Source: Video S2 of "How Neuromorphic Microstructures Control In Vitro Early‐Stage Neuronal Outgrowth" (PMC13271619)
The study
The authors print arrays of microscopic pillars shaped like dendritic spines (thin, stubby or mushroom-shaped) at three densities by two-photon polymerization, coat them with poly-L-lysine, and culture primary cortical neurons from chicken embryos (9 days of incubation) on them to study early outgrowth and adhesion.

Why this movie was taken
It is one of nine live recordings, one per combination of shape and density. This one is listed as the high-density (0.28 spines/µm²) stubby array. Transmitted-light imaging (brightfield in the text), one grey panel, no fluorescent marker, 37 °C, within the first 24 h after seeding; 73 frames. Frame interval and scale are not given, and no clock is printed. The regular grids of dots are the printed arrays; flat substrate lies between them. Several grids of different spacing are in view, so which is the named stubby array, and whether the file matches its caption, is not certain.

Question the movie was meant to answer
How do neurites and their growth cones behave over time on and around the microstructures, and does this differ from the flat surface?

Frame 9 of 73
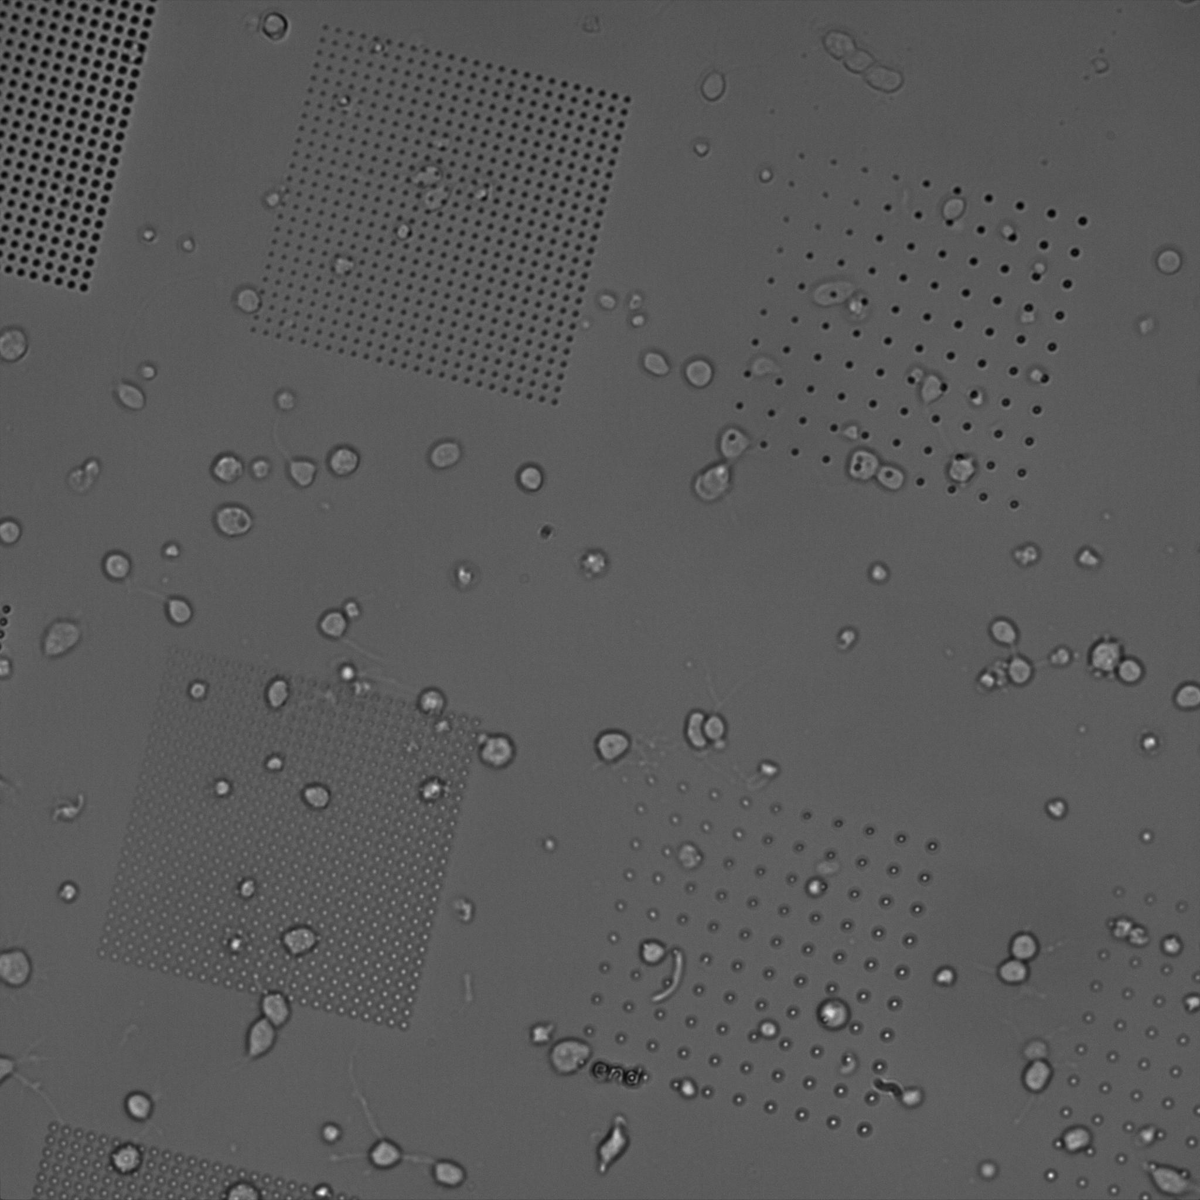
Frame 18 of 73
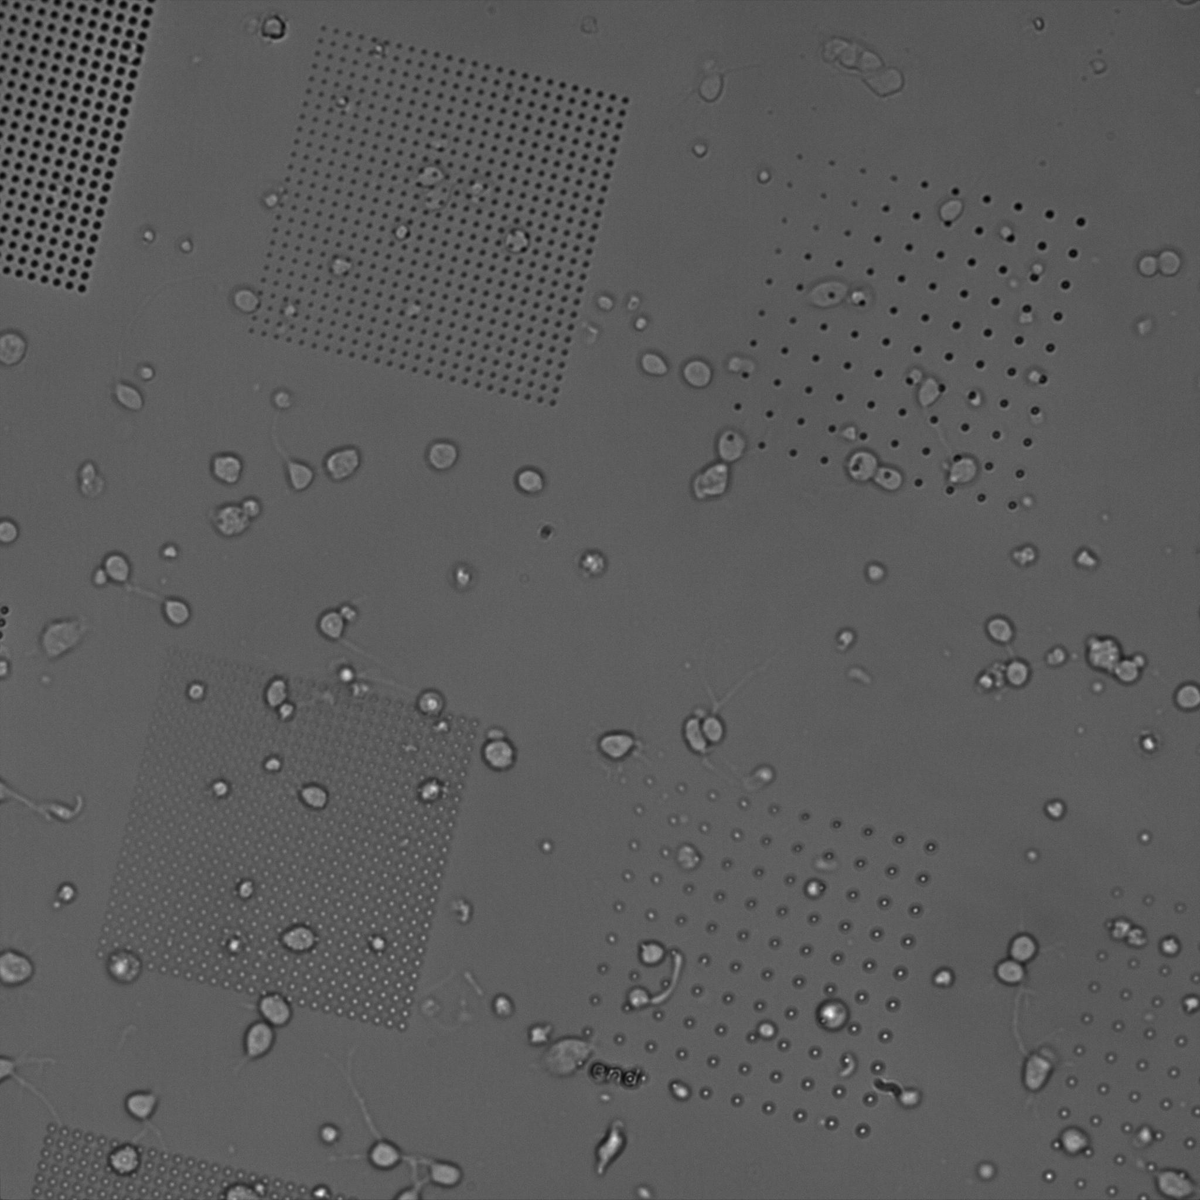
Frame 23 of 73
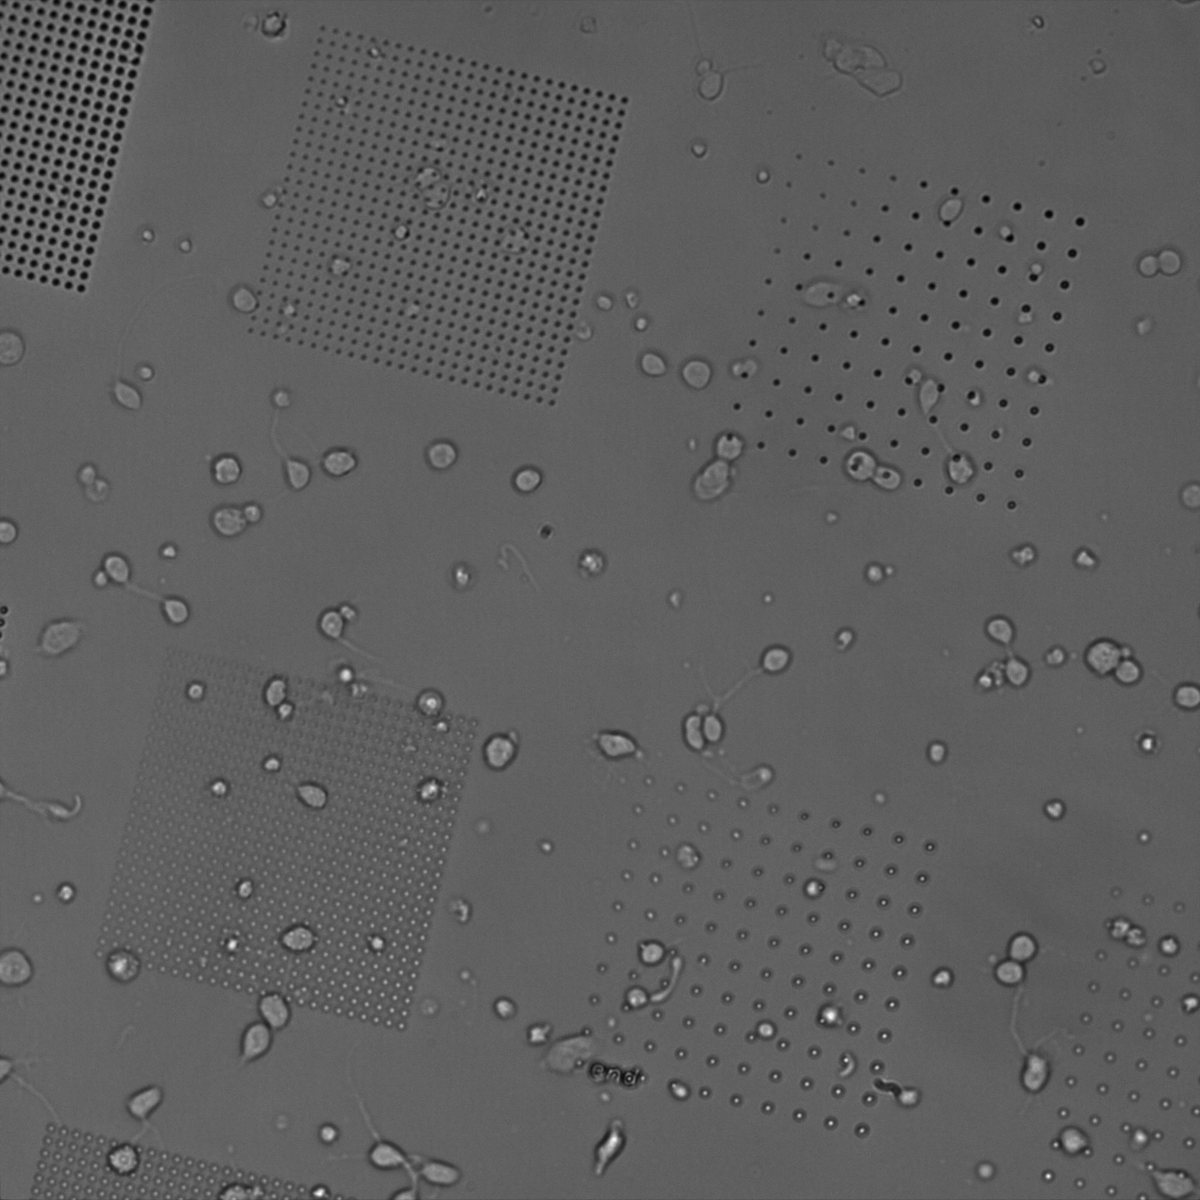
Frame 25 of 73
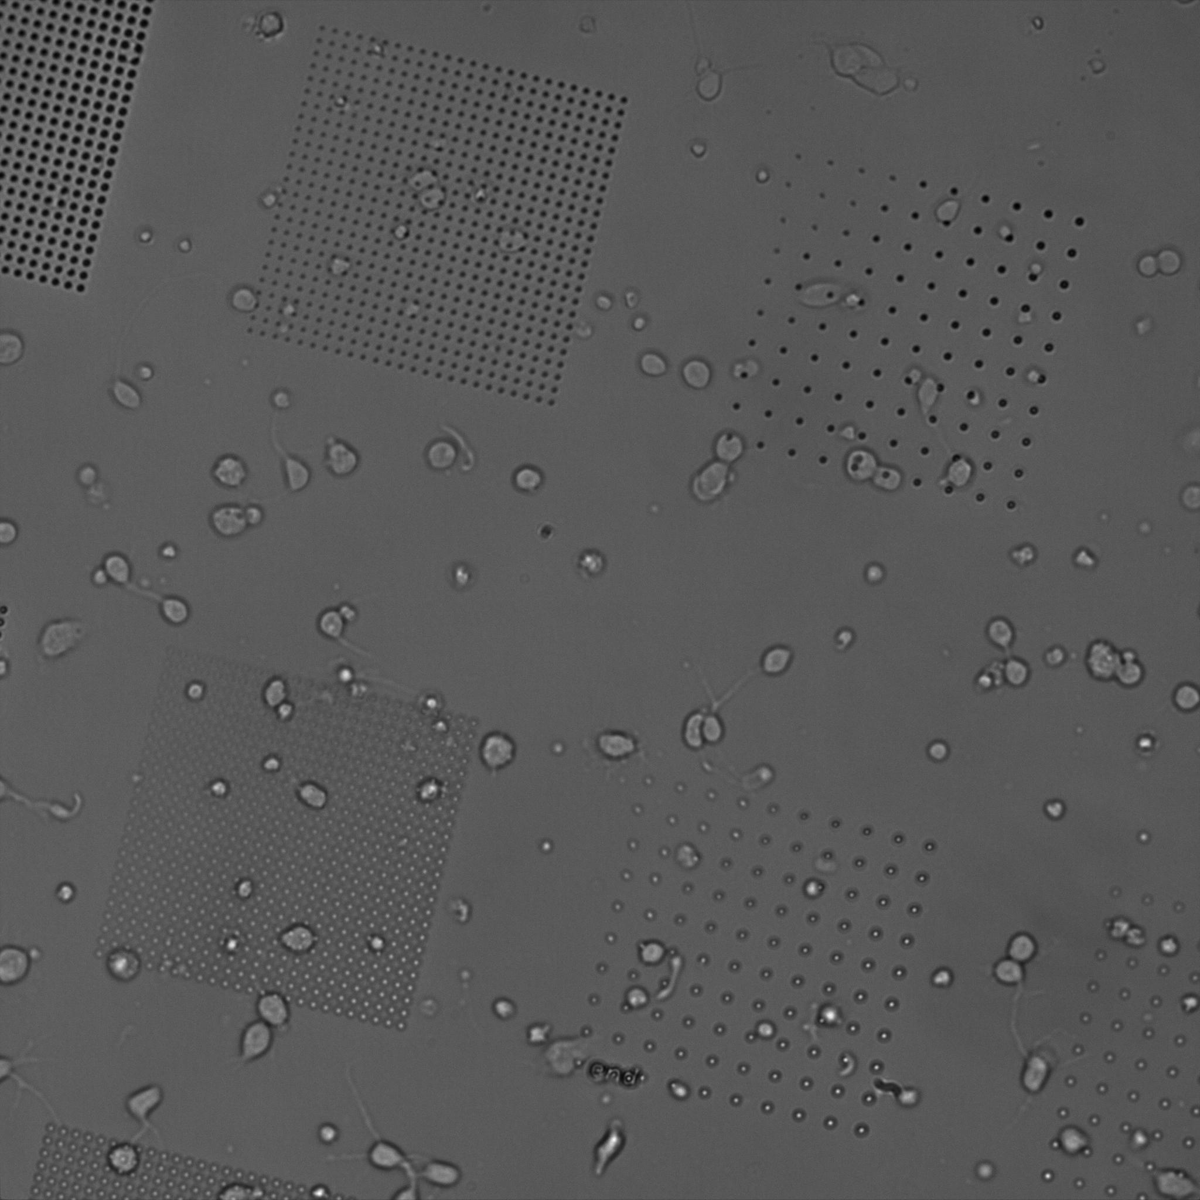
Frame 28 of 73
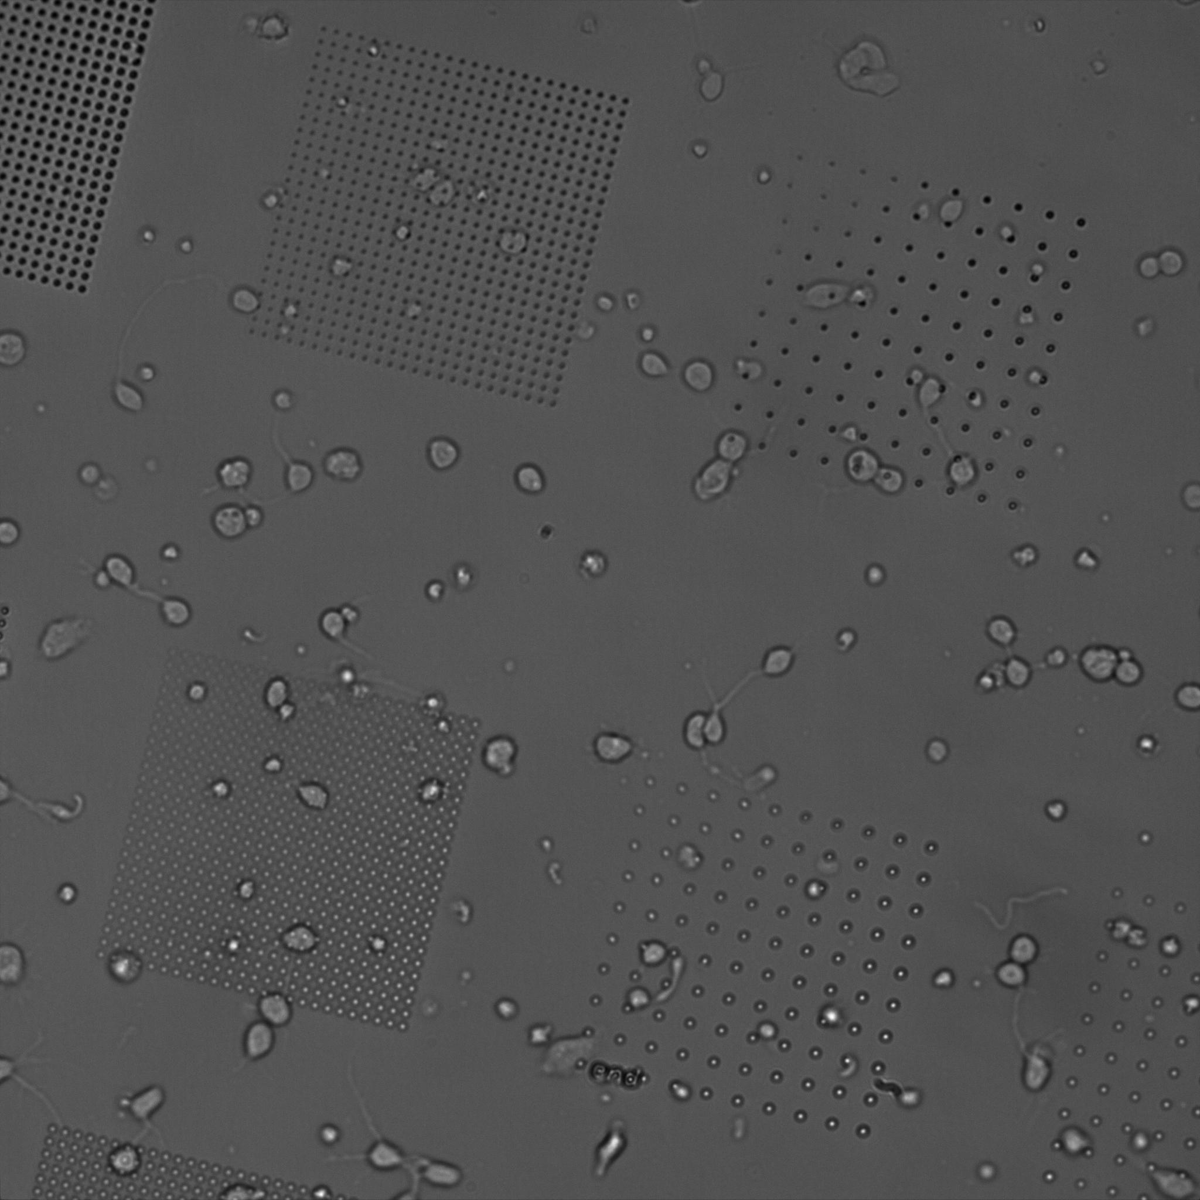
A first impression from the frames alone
A small pale body leaves one soma, crosses the neurite bridge and docks on the other; the bridge then looks like one thick shaft. Seen: a pale round body sits on the bridge side of the lower soma from about frame 3, before the bridge is clear, and seems to overlap it repeatedly until about frame 35. It separates around 36-38, is on the shaft at 40, and touches the upper pair by 42, where it stays to frame 73. From about 44 the shaft is thicker and the lower soma becomes a lasting teardrop. Known: neurons and precursors can migrate along neurites, and passive bodies can be dragged by a contracting tether. Inference: either a small cell used a neurite as a track between two somata, or a weakly held body was carried by shaft recoil. A full soma-to-soma transfer, followed by a stiffer-looking shaft, is not predicted by the background.

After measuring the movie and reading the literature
Small body switches between two neurons
In one case, a small round body that had shifted around one young neuron sat briefly beside the thin process joining it to a neighbour, then reappeared against the neighbour and kept shifting around it; how it crossed was not recorded, but a passive, loosely stuck body is the likeliest reading.

First, the limits: this is one body, one transfer and one shaft. Its last 12 µm fall between two frames, and no label, faster recording or drug test exists to show how it crossed.

What is seen. A pale round body, probably about 6 µm across if the dense grid is the 4 µm-pitch array, is absent in frames 1-2 and appears against the lower neuron at frame 3. For some thirty frames it shifts around that soma, sometimes overlapping it. It separates at 36-37, sits beside the thin neurite at 38-41, and at 42 a matching body is against the upper neuron, where it stays to the end.

What it may mean. The body shows no leading process and sometimes steps backwards. After docking it keeps a fixed distance from the upper soma (22.9 ± 0.8 px) while its bearing wanders over 80 degrees, stepping 5.7 px per frame against 1.0 px for attached cells. That fits a weakly stuck body. With an inferred 20-minute interval, diffusion could cover the jump. But a free body would normally have drifted off, its net course was towards the upper cell, and other small bodies stay put. Passive exchange is therefore the leading reading at about 55%, not a demonstration. Recoil is unlikely: neither somata nor shaft move when the body does.

The "thicker shaft" is uncertain. Fitted width hardly changes (3.0 to 3.2 px); a second width measure rises at mid-shaft but not overall lower down; contrast rises, then falls back; focus drifts. Strands do come to look like one, and the lower soma becomes a teardrop from about frame 48. Two other neurons formed teardrops with no transiting body, so a link is not needed, and is not tested.

Does it repeat? A round body changing somata was found in 0 of 4 other movies, in hand-picked regions. Round bodies changed position on cells in 2 of 4. In VideoS5 one spindle-shaped body with processes crosses a bridge gradually in frames 3-12, which looks like somal migration.

Source and literature. Nothing read or viewed reports this; the supplementary pictures, including S6B, were not seen. The nearest opened paper is migration along axons (PMC6243072); surface transport of beads is also known (PMC5299216), as is shaft zippering (PMC5478281, abstract).

Verdict. A real but modest single event, most likely a passive passenger that changed host.

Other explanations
(1) A small immature neuron or progenitor actively migrating along the neurite, about 20%. For: VideoS5 (1 event) shows that a body can translocate along a bridge in these cultures; net course towards the upper soma. Against: that body became spindle-shaped with processes, whereas this one stays round and later wanders.
(2) Body attached to a retracting side branch or moving membrane of the upper neuron and pulled in, about 15%. For: a second thin branch leaves the upper soma near the docking point in frames 35-40; beads bound to lamellipodia are carried rearward (PMC5299216). Against: the body is not seen joined to that branch and moves backwards at times.
(3) Shaft recoil carrying it, about 3%. Against: somata and shaft do not move at 41-42; a recoil and full return within one interval would be missed.
(4) The body at 42 is a different object that landed as the first floated off, about 7%. For: new bodies do land during the movie (frames 62-64). Against: needs a coincident loss and arrival; contrast is similar (0.143 at 41, 0.124 at 42), though it does fall by about 13%.
(5) Separate question, shaft change as focus only: not excluded. Contrast rises while pillars and somata lose contrast, which speaks against it; width change is near the resolution limit.

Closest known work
Nearest opened: PMC6243072 (opened in part): midbrain neurons migrating along axons in rodent embryos, with a leading process. Same: a cell using an axon as substrate. Differs: directed, elongated neurons in tissue; closer to the VideoS5 event than to this round body.
PMC5299216 (opened in part): beads bound to fibroblast lamellipodia are carried rearward; weakly tethered ones drift off. Same: an object held on a cell surface. Differs: beads, fibroblasts, micrometre range.
PMC5478281 (abstract only): axon shafts zipper together under tension. Same: possible cause of several strands becoming one. Differs: no passenger body.
PMC11790904 (abstract only): saltatory somal translocation. Differs: the neuron's own soma.
What is left as new: only a single unlabelled instance of a round body changing from one soma to another along or near a neurite. No match appeared in 6 searches of open-access titles and abstracts, which would not index an incidental event like this.

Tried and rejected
Drift, focus and spliced frames: frames aligned on the sparse array; drift is gradual, about 9 px in all, with no splice at 38-44. Shaft recoil disfavoured by stationary somata and shaft. Bleb of the lower soma disfavoured: abrupt appearance at frame 3 and clear gap at 38-41. A clear widening by Gaussian fit was not found, while the half-maximum width gave a rise at mid-shaft and none overall lower down. Blob detection fails when the body overlaps the soma (frames 13-18, 23-28). The lower cell at lower left also becomes a teardrop, but with two small bodies nearby, and rounds up again, so it is not used as a body-free control.

